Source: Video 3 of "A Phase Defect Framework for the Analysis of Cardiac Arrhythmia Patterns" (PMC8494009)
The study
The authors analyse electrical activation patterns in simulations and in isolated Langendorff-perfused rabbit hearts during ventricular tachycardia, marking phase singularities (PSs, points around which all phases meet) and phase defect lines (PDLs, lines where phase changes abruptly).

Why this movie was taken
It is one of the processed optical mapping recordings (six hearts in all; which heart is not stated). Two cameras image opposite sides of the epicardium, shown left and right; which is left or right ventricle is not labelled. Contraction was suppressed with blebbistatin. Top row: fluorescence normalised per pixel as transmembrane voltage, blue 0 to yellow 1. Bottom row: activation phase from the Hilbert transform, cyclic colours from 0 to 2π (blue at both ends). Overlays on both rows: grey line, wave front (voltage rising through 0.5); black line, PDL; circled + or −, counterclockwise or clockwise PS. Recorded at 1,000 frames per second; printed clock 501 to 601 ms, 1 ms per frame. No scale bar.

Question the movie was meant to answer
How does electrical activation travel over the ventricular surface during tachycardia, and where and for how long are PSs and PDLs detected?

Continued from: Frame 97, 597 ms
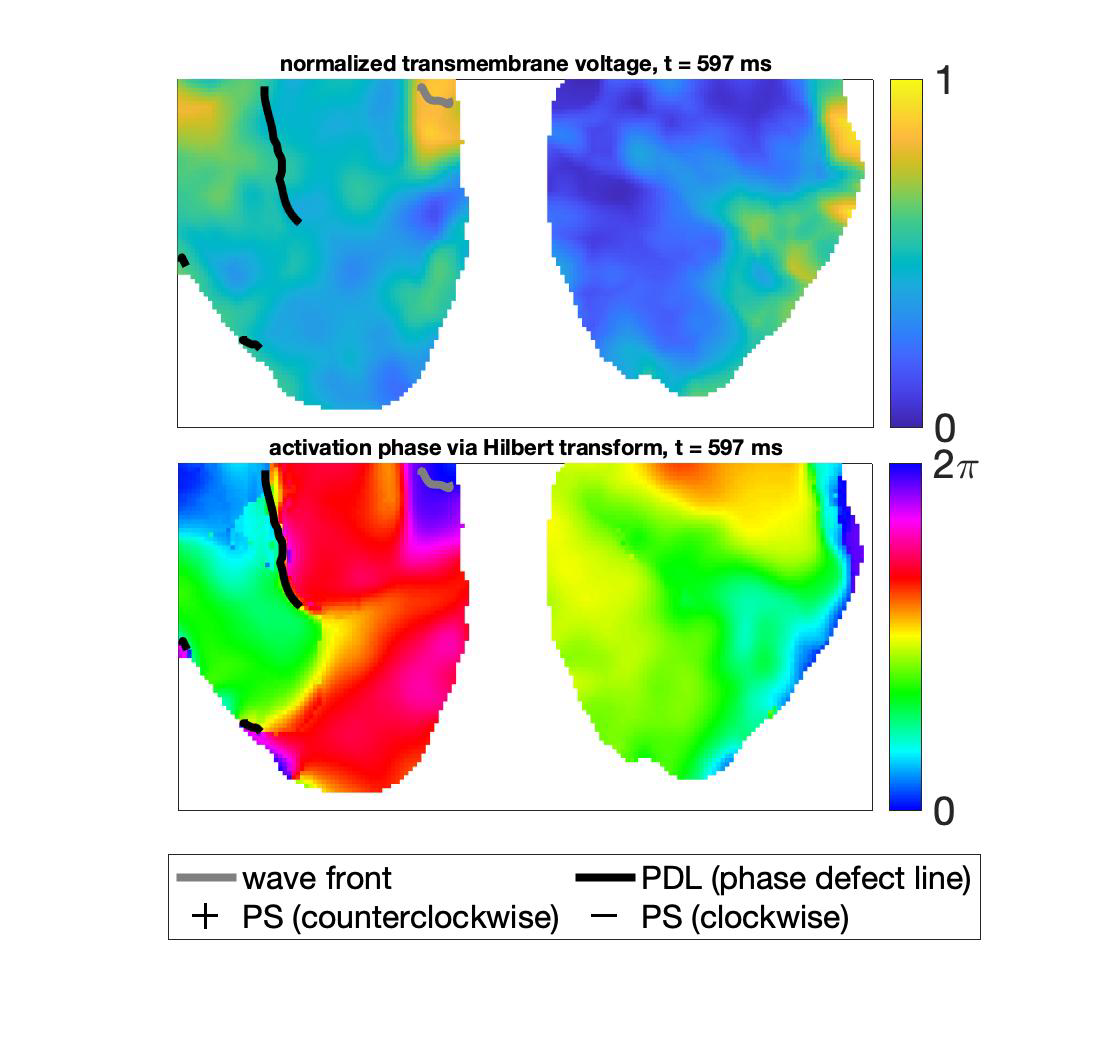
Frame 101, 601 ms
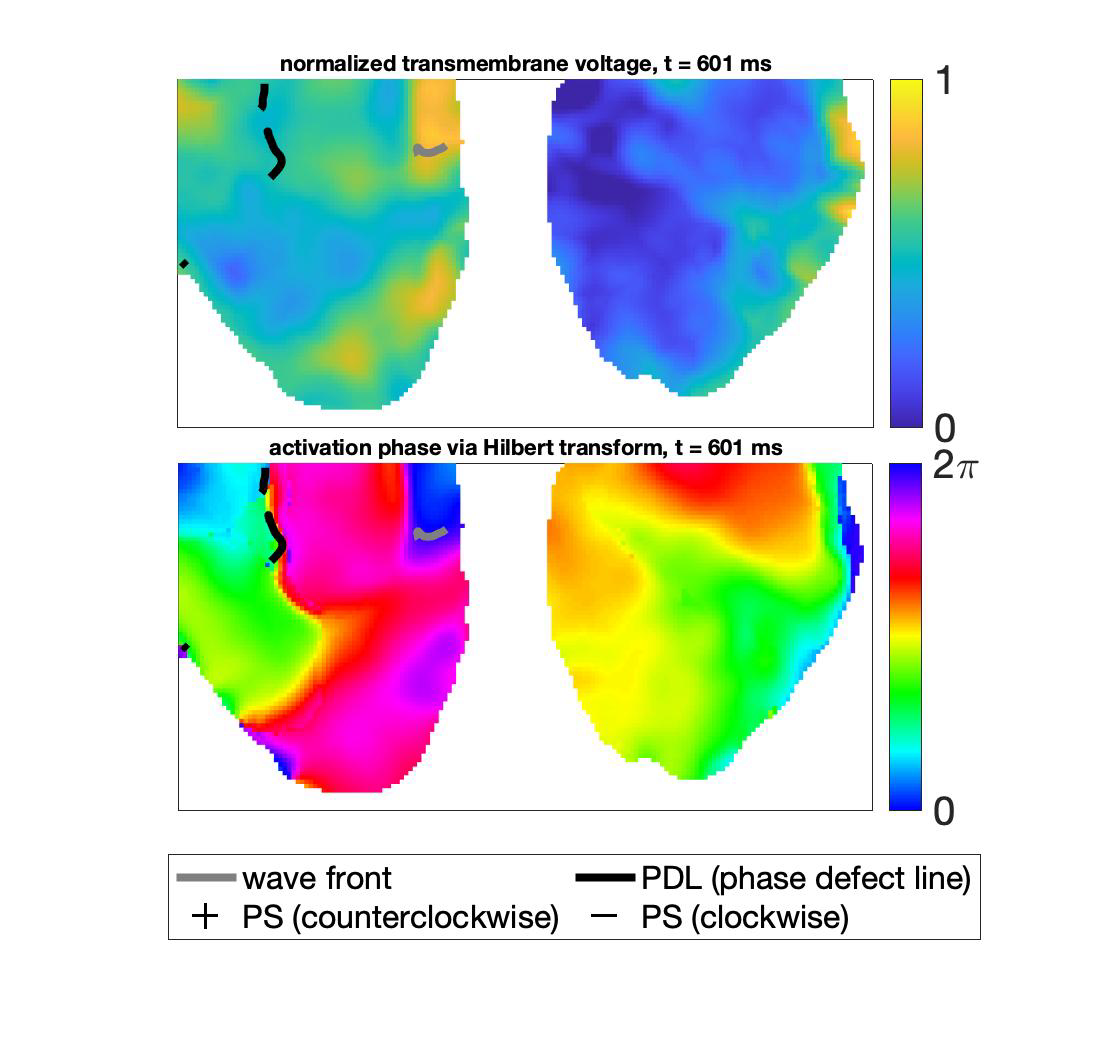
In the left view, the new activation extends over the far flank from several sites rather than as one surface wave. The far-flank base's front moves apically, while the patch nearer the apex strengthens. A second patch toward the apex and weaker central muscle rise almost together, visibly by 599 ms, without a drawn front and with less excited muscle still between. This again favours deeper or unseen input, about 46–50 ms after the previous cycle.

The inner-border PDL breaks into two basal pieces by 598 ms, although the phase step visibly continues beyond it. A − PS appears only at 598 and 600 ms, so it is a flickering detection rather than a rotor.

In the right view, the near flank stays near rest and is still falling at the stage when it depolarised strongly last cycle (557 ms), and the gap has no front, PS or PDL. The re-entrant circuit has therefore missed its expected return. The central base, by contrast, just begins to depolarise again at its edge, so its source does not appear to need the gap circuit. The recording ends with tachycardia continuing on the left and restarting, from the base only, here.

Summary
Coupled ventricular myocytes pass on excitation, and refractoriness determines where it can go next. The recording covers about two cycles, with local activations mostly 40–50 ms apart (median 43 ms). Drawn fronts lie near the voltage peak, about 7 ms after mid-upstroke.

In the right view, activation emerged between two nearly stationary central PSs (511–516 ms) and split into arms turning in opposite senses (520–531 ms), as in figure-of-eight re-entry. The counterclockwise arm stalled near the outer flank by 534 ms. The clockwise path closed: mid-upstroke passed from near flank to base, centre and back to the near flank at 553–557 ms, after about 15 ms at the gap. A separate basal arrival, of deeper or unseen origin, fed it. In the second cycle, apical and basal upstrokes met at about 573–575 ms (drawn fronts joined at 582 ms); the near flank stayed near rest at 601 ms, while the central base began rising again.

In the left view, the early flank and the rest of the ventricle activated alternately, separated by a recurrent phase border. Several far-flank sites rose nearly together in both cycles. Tachycardia continued there; termination was not shown.

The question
Partly answered. Activation travels as splitting, colliding and blocked fronts, combined with surface arrivals of unresolved origin; 520–531, 553–564 and 573–584 ms show this best. The right central PSs were the longest-lived, detected with interruptions from 501 ms until 578–579 ms. Phase wound in opposite senses around the two sites until about 573–578 ms. A PDL developed between them from 551 ms, was continuous at 572 and 574–577 ms and faded by 585 ms, so they may be ends of a block line. Most other PSs lasted only a few milliseconds, flipped sign or appeared in pairs, often along PDLs; the left basal PDL outlasted its PSs (509–513 ms). In other recordings, conventional detection also places spurious PSs on block lines (PMC13705599). About 100 ms, with no view of depth or of conduction itself, cannot separate every PDL into block, delay or processing error.

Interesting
1. The right gap conducts intermittently: the near flank re-excited through or beside it by 557 ms, but did not by 601 ms. The collision may have removed the returning wave, or the gap may be a weakly coupled region. Confidence: moderate for the missed return, low for its cause. Pace across the gap at several rates, then examine connexin43 and fibrosis there.

2. Separate left far-flank sites reach mid-upstroke within about 5–9 ms of each other in both cycles (542–547, 588–597 ms), and the right central base rises at 524, 564 and again from 597 ms, when the gap circuit is absent. Purkinje or intramural conduction could deliver this. Confidence: moderate for recurrence, low for route. Add transmural electrodes, then ablate endocardial Purkinje fibres with Lugol solution, as done in isolated rabbit hearts (PMC10115947).

3. The pace is surprisingly fast, about 23 activations per second; other blebbistatin-treated rabbit hearts fibrillated at 9 ± 2 Hz (PMC7264405). Some muscle did not follow every cycle: the left early-flank base and right basal outer edge activated only about 75–80 ms apart, as in local 2:1 block. Either cells are re-excited before full recovery, or the clock is not true milliseconds. Confidence: moderate for the intervals, which rest on two cycles, and low for the meaning. Check the clock against an electrocardiogram, and measure action potentials with microelectrodes and refractoriness by premature stimulation.

